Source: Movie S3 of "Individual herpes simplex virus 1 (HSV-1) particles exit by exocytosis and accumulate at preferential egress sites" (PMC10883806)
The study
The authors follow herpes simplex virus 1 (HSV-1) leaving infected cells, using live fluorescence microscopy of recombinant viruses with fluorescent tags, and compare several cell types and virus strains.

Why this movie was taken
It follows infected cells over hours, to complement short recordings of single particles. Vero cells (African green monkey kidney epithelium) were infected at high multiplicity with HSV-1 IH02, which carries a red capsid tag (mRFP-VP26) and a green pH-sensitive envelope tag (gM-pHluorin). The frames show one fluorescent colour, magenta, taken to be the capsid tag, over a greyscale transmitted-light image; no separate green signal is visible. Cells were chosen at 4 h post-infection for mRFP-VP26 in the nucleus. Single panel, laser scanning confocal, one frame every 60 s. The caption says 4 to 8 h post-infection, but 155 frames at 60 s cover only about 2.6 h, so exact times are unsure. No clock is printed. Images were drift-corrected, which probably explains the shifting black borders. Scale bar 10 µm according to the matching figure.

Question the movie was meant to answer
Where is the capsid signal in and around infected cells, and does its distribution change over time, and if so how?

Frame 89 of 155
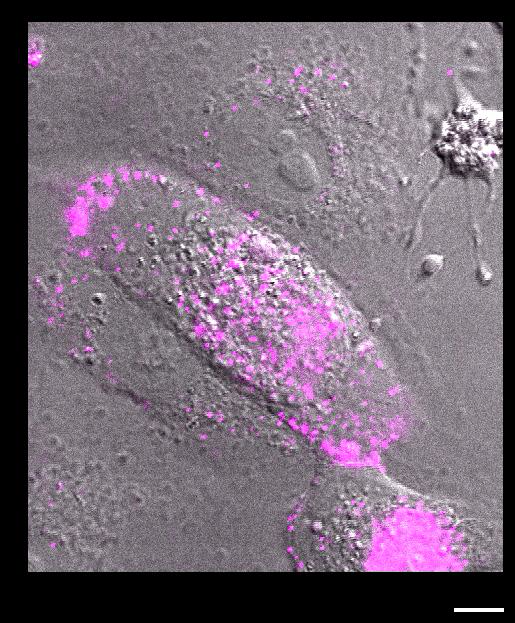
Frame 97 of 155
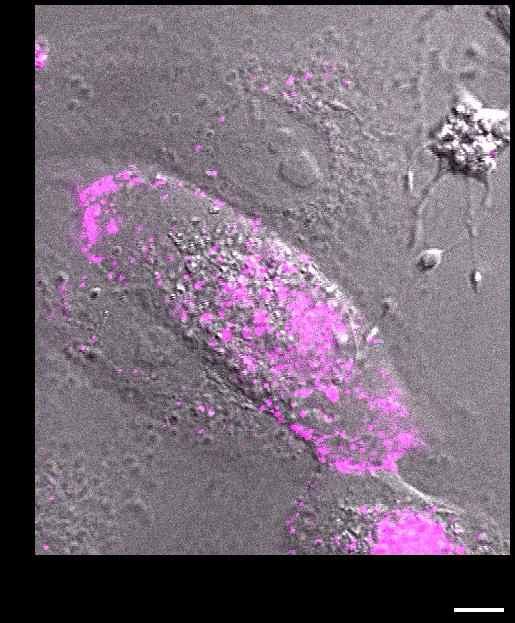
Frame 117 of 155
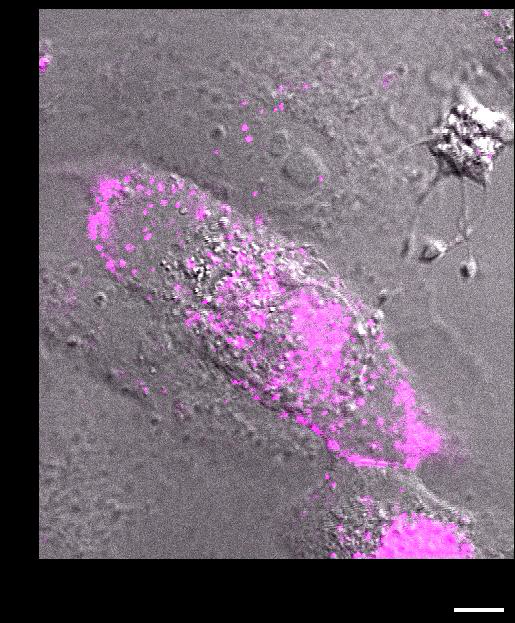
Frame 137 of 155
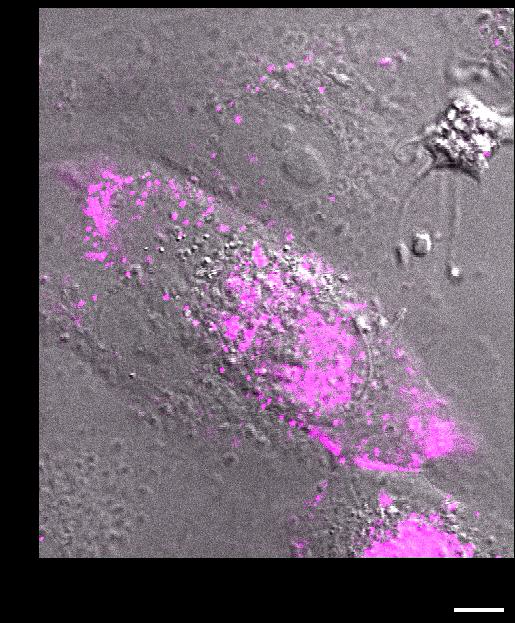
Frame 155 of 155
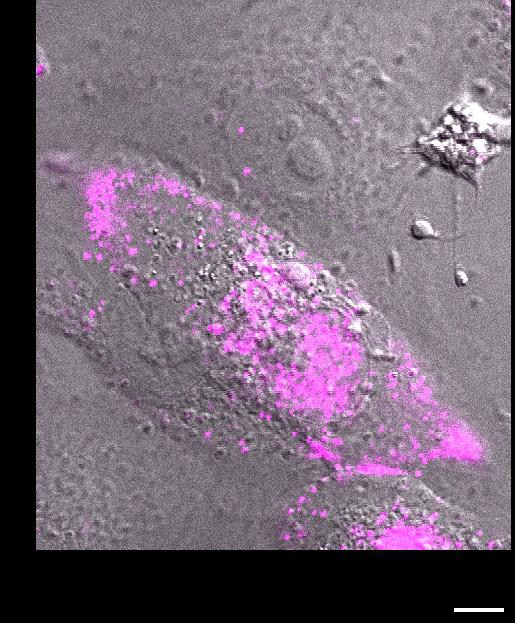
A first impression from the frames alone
A capsid-loaded corner grows outward and becomes the dominant surface store. Seen: VP26 at this corner changes from scattered puncta to a broad patch and then a compact, wedge-shaped mass at the tip, while the corner moves outward by about 12 µm (earlier note). The border a few micrometres away hardly advances, although it is also loaded. Known: HSV-1 carriers can reach preferred peripheral exit sites. Inference: either frequent carrier fusion adds membrane and helps extend the corner, or a protruding adhesive corner captures carriers. Loading and advance coincide here but not at the border, so accumulation alone is not enough to cause extension.

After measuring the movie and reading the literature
Virus-loaded cell corner advances, but isn't the largest store
In one herpes-infected cell, a corner already packed with virus capsid signal moved outward by about 13 micrometres in an hour with no clear gain in signal, while the more heavily loaded opposite end first pulled back and then stayed nearly still, so load alone does not set whether a cell edge advances.

This is one corner of one cell, and no marker of membrane, adhesion or exocytosis is present, so only movement and capsid signal can be judged; cause is untested.

The corner does advance. From frame 97 to 153 its tip moves about 13 um by hand marking, and its front 13-14 um after subtracting the motion of neighbouring cells. The distance between the cell's two loaded ends grows by 11.7 um, which registration cannot fake. Averaged transmitted light shows the outline changing from blunt to triangular. The advance starts earlier than reported, near frame 65, although that part is less certain because the field was re-registered.

The corner is not the dominant store. Late on, the upper-left end carries about twice its signal and the border a similar amount. Nor is there a clear gain while the corner makes its main advance: block means are 92, 76, 75 and 87 across frames 97-155, though scatter would hide changes of about 20% and bright pixels are clipped. Most loading came before frame 61. Against this, hand-marked discs still rise during frames 61-97, and a wider disc rises slightly later, so early loading and early advance may overlap.

The useful comparison is the opposite end. It advanced while loading in frames 1-55, withdrew 2-5 um by frame 97, then stood nearly still, all while its load rose. In Movie S4 one corner first filled and enlarged, then receded while loaded (by eye). Sustained advance therefore repeats in 0 of 1 informative movie. In these examples load accompanies advance, standstill and withdrawal, which supports the reader's narrow statement that accumulation is not sufficient for extension. It does not exclude a contribution.

I favour ordinary spreading of the cell carrying an already loaded egress corner (0.6). Fusion-driven extension (0.15) and capture by a protruding corner (0.2) remain open. Thin processes lead the signal in 2 of 6 frames examined, and the lag test was inconclusive.

The source paper shows this cell and this corner in Fig. 10A, reports accumulation but not the advance, and notes dynamic protrusions that accumulate virus. It explains sites by microtubule arrangement, since KIF1A marks cell tips without infection; related work places Rab6a at adherent corners and Rab6 exocytosis beside focal adhesions, with cause left open. What remains new is small: a within-cell comparison of edge motion and load.

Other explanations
1) Carrier fusion adds membrane and helps extend the corner, about 0.15. FOR: filling coincides with enlargement early at the upper-left end (frames 1-55), in S4 (frames 31-91), and by hand-marked discs at this corner in frames 61-97; VP26 does not report fusion or capsid-free particles. AGAINST: no clear gain during the main 13 um advance; the more loaded end withdraws then stalls; S4 corner recedes loaded.
2) A protruding adhesive corner captures carriers, about 0.2. FOR: same early coincidence; thin processes about 4 um ahead of the signal in frames 97 and 121 (2 of 6 frames examined); published Rab6-focal adhesion link. AGAINST: no clear gain after frame 97; edge and signal coincide in the other frames. Capture balanced by loss is not excluded.
Order test: load gain against front speed, largest |r| 0.29 against a 95% circular-shift level of 0.37: inconclusive, weakly powered, cannot favour either rival or the main reading.
3) Drift or registration, under 0.05 after frame 97; contributes before it.
4) Focus change contributes to the patchy look (transmitted-light SD falls 30.9 to 28.3) but does not move the outline.

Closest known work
Nearest opened: PMC10883806 (source): same cell, gradual accumulation at corners, extensions and contacts, and dynamic protrusions that accumulate virus. Left as new: in this one cell, the comparison of edge displacement with load at two ends. PMC11406995 (passages opened): Rab6a and HSV-1 accumulate at adherent corners, extensions and junctions, Rab6a also without productive infection; no edge-motion analysis in the passages read. PMC6605799 (passages opened): post-Golgi exocytosis hotspots beside focal adhesions in uninfected cells, cause and effect left open; no virus load. PMC2262946 (abstract only): a murine gammaherpesvirus drives outgrowth of actin fronds carrying virions; different virus and structure. PMC4256261 (abstract only): PRV exocytosis by TIRF. My searches found no abstract comparing corner load with corner advance in HSV-1; they cover open papers only.

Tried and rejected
Trackers on neighbouring cells drift by several um, so end-to-end distance and two separate neighbour corrections were used. Cross-correlation was inconclusive. A fixed 'lobe' box rose 261 to 487 but the cell body moves into it, so it cannot measure corner load; I report it because it points the other way. Bleaching check failed (lower nucleus leaves its box). Automatic fronts failed in some frames before 18. S1 drift inconclusive. My first wording, that the other end withdraws throughout and corner load is flat throughout, was too strong: see checks.

